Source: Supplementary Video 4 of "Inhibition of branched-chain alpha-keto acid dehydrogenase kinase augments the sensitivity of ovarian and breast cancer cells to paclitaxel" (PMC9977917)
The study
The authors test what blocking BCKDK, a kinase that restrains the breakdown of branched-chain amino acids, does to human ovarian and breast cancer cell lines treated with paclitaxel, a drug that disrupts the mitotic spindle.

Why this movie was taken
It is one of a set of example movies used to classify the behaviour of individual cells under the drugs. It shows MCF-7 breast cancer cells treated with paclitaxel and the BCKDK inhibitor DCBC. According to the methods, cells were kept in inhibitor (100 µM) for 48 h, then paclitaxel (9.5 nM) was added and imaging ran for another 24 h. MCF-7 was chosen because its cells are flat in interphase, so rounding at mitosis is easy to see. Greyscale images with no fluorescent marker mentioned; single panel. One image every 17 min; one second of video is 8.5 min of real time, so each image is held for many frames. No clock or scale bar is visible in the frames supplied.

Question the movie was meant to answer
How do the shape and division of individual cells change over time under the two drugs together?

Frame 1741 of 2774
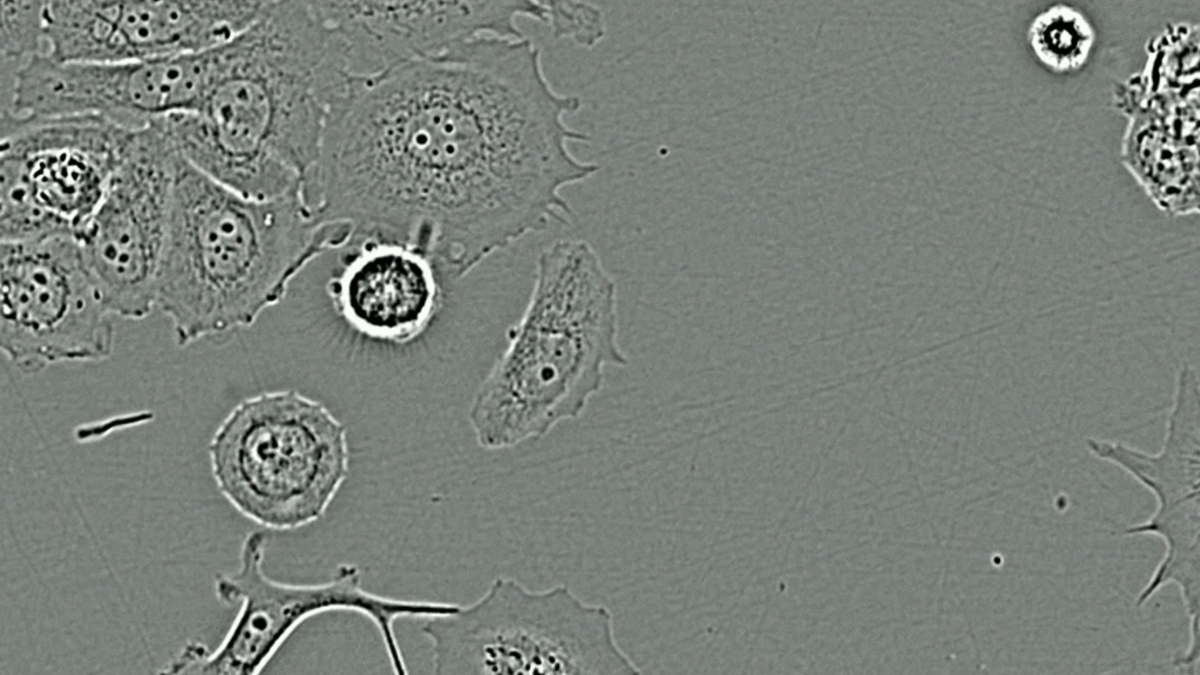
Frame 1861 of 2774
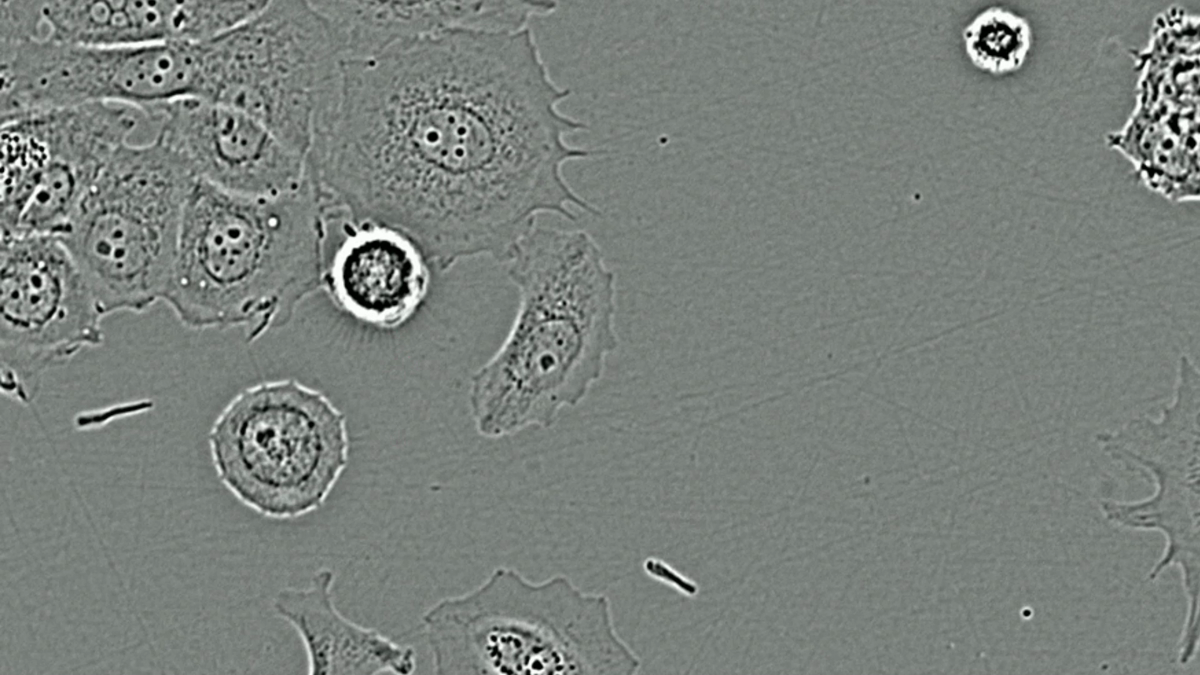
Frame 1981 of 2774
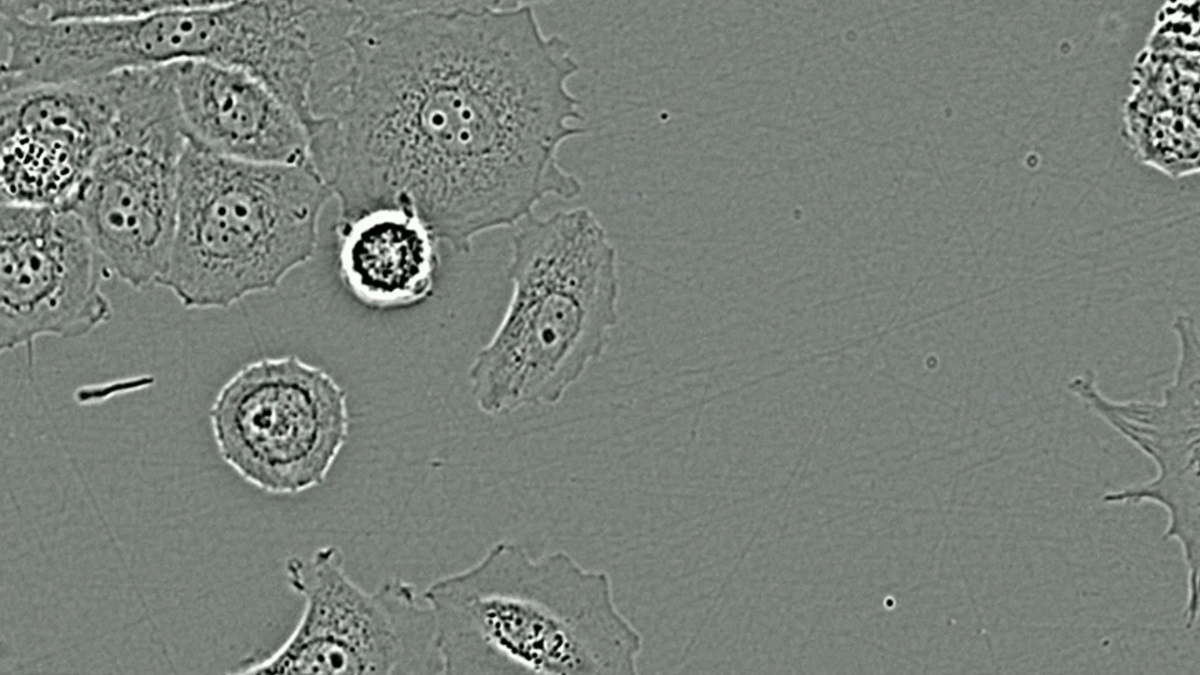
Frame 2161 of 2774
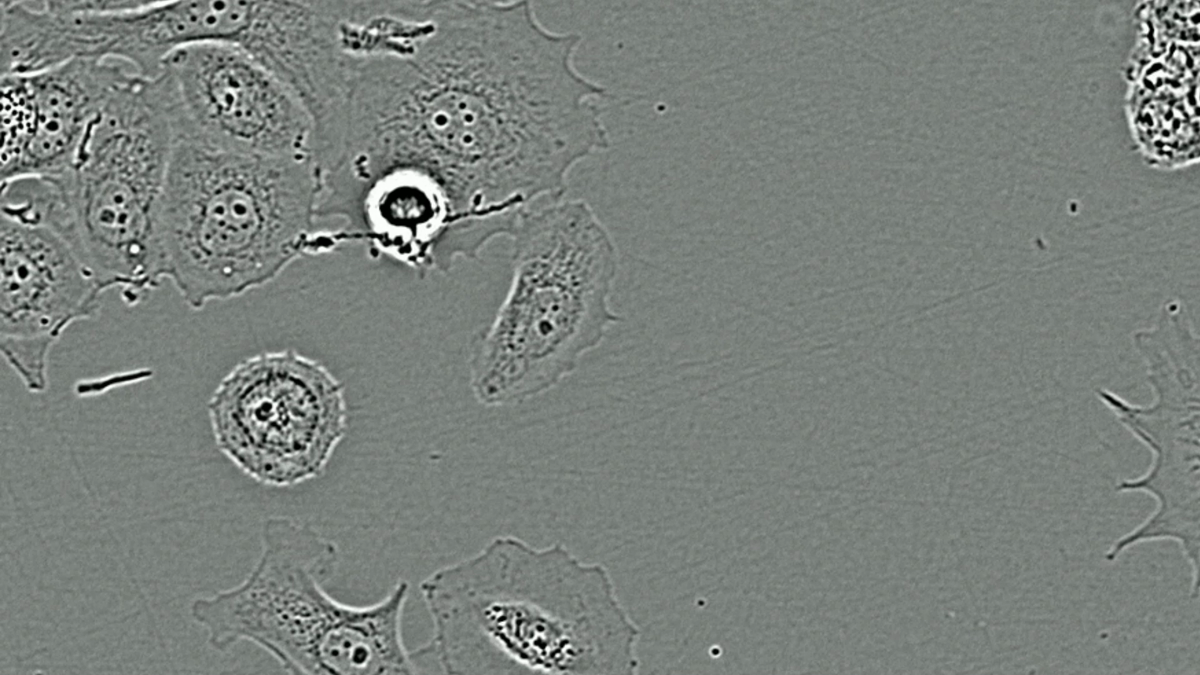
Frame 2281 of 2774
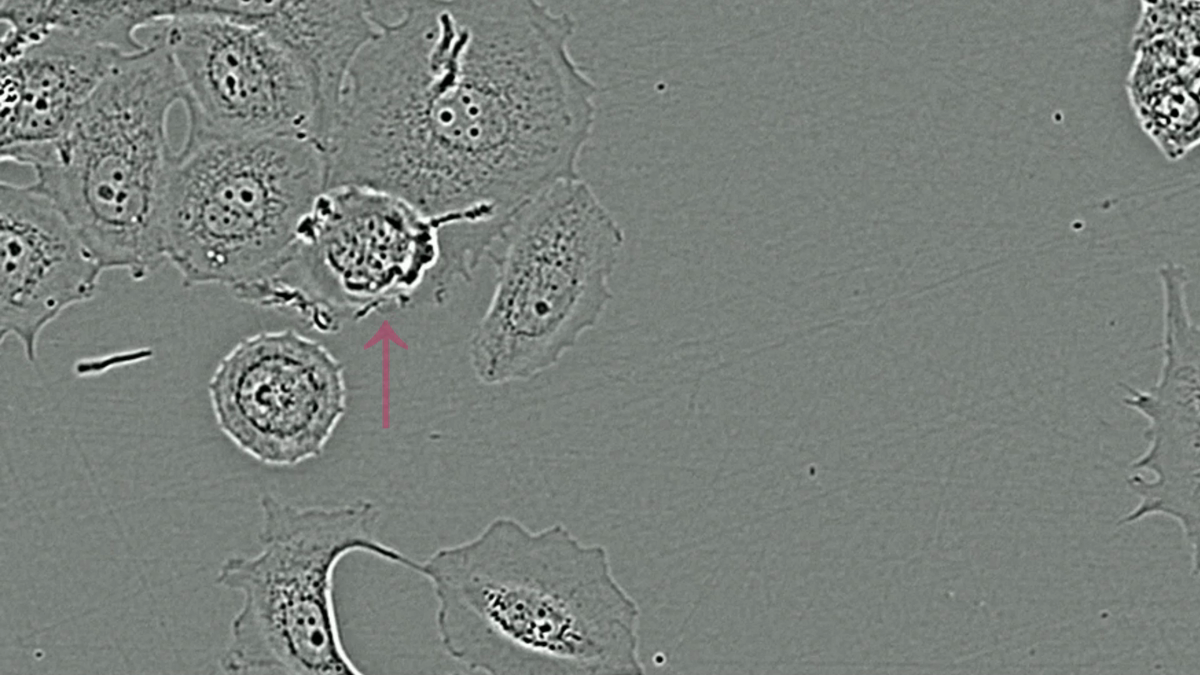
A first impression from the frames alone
Undivided exit comes early for a slippage event. Seen: the cell is rounded for about nine image intervals (about 2.5 h) and then respreads as one body. The notes say the companion paclitaxel-alone cell stays round for about 10 h. Established: slippage under a sustained checkpoint usually follows many hours of slow cyclin B loss. Inference: the short arrest suggests either that the checkpoint was satisfied and cleavage failed, or that BCKDK inhibition weakened the checkpoint or sped cyclin loss. These have different meanings for the drug combination, and one cell cannot choose between them.

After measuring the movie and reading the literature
Early undivided exit also occurs without the inhibitor
One breast cancer cell under both drugs rounds up for about 2.5 hours and flattens again undivided, but the paper's own charts show exits as quick in 4 of 97 cells with both drugs and 2 of about 30 with paclitaxel alone, so the short time cannot be put down to the second drug.

A cell that rounds for mitosis and flattens undivided may have slipped out under an active checkpoint, or entered anaphase and failed to cleave. The first reader saw one cell do this after about 2.5 h and asked whether that was too quick for ordinary slippage.

The deciding tests, cyclin B and checkpoint or spindle markers, cannot be run on unlabelled images, so cause and route remain inferred. The timing is sound. The movie holds 47 images. The arrowed cell is flat at 1721, round from 1741 to 2221 and flat at 2281, nine intervals or 2.55 h, although the halo detector loses the ring at 2221 and briefly at 2101. At 2101, one image only, it is multi-lobed; it then re-rounds and spreads as one cell. About ten nucleolus-like spots replace two to four, suggesting, without proving, a multi-lobed or multinucleate cell. Four comparison cells in both drugs divide within 34-68 min.

What fails is the idea that this time needs a special explanation. The fate maps show undivided exits within 4.4 h in 4 of 97 entries with both drugs and 2 of about 30 with paclitaxel alone (Fisher p = 0.63). These counts are too small to exclude a moderate effect, and only one paclitaxel-alone event is under 3 h. The arms separate later: 43% versus 16% have exited by 12 h. Two solvent cells also flatten undivided at about 2 h and 0.7 h. The paclitaxel-only movie shows one multi-lobed exit after at least 2 h and one undivided exit after about 12.5 h. In a lung line, 10 nM paclitaxel alone gives 155 ± 200 min in mitosis.

Ordinary variation at low-dose paclitaxel is the best account (about 0.6). Abortive multi-lobed cleavage, for which partial cytokinesis failure is a known precedent, is slightly favoured but unproven (0.4). Aurora-mediated checkpoint weakening stays possible.

A by-product concerns the control. The text says 0/100 paclitaxel cells exited, but S11 shows about 14 that flatten or reverse cytokinesis, and about 70 already round at time zero, against about four in S13. The arms start unmatched, though the later difference persists among cells seen to round.

Fate, timing and interpretation category are in the source paper (Fig. 5, S13). One S13 cell matches nine intervals; identity is inferred. Fig. 6 was read about but not viewed.

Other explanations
1. DCBC weakens the checkpoint or speeds cyclin loss and shortened this arrest; about 0.25. For: authors' model, 68/100 exits versus a stated 0/100; real excess of exits after 8 h. Against: early exits 4/97 vs 2/30.
2. Paclitaxel weakly active in this field; about 0.1. For: two neighbours divide in 34-51 min. Against: arrowed cell takes longer and ends abnormal.
3. Rounding not mitotic; about 0.04. Against: full rounding with fibres and changed nucleolar pattern.
4. Movie artefact; about 0.01. Regular image changes; a skipped image cannot be excluded but would not matter.
The four and the main 0.6 are alternatives for the shortness. Exit route is a separate question: abortive cleavage after a satisfied checkpoint about 0.4, slippage about 0.35, undecided about 0.25.

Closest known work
PMC9977917 (opened): the source; same fate, condition and plotted durations.
Nearest other paper: PMC7893169 (opened). NCI-H460 lung cells in 10 nM paclitaxel alone spend 155 ± 200 min in mitosis (n = 30) against 31 min in control. Same dose and similar time; differs in cell line, no BCKDK inhibitor, and time is to division rather than to undivided exit.
PMC5711930 (opened): Aurora B inhibition causes slippage from paclitaxel arrest in HeLa and breast cells; direct inhibitor, 100 nM paclitaxel.
PMC10602348 (opened): low-dose microtubule poisons give multipolar spindles and partial cytokinesis failure; other cells, with markers.
PMC5017606 (opened): slippage at 30 nM in HepG2 and HeLa; no single-cell timing in passages read.
PMC3006339, PMC7098889: listings only. No other BCKDK-and-slippage paper came up in one search. Left as new: only the unproven early/late split of exits in S13.

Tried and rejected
Frame repeats or splices: not found. Excess of early exits in the combination arm: not found, 4/97 vs 2/30; the same Kaplan-Meier reading does show the later difference (43% vs 16% by 12 h). Within 3 h: 1/97 vs 1/30, p = 0.42. Spot counting: limited, inconsistent before mitosis. Metaphase bar as a test: dropped, since a cell that divided also showed none. Paclitaxel-only edge cell as a duration: lower bound only. MDA-MB-468 timing: too crowded at the sampling used.

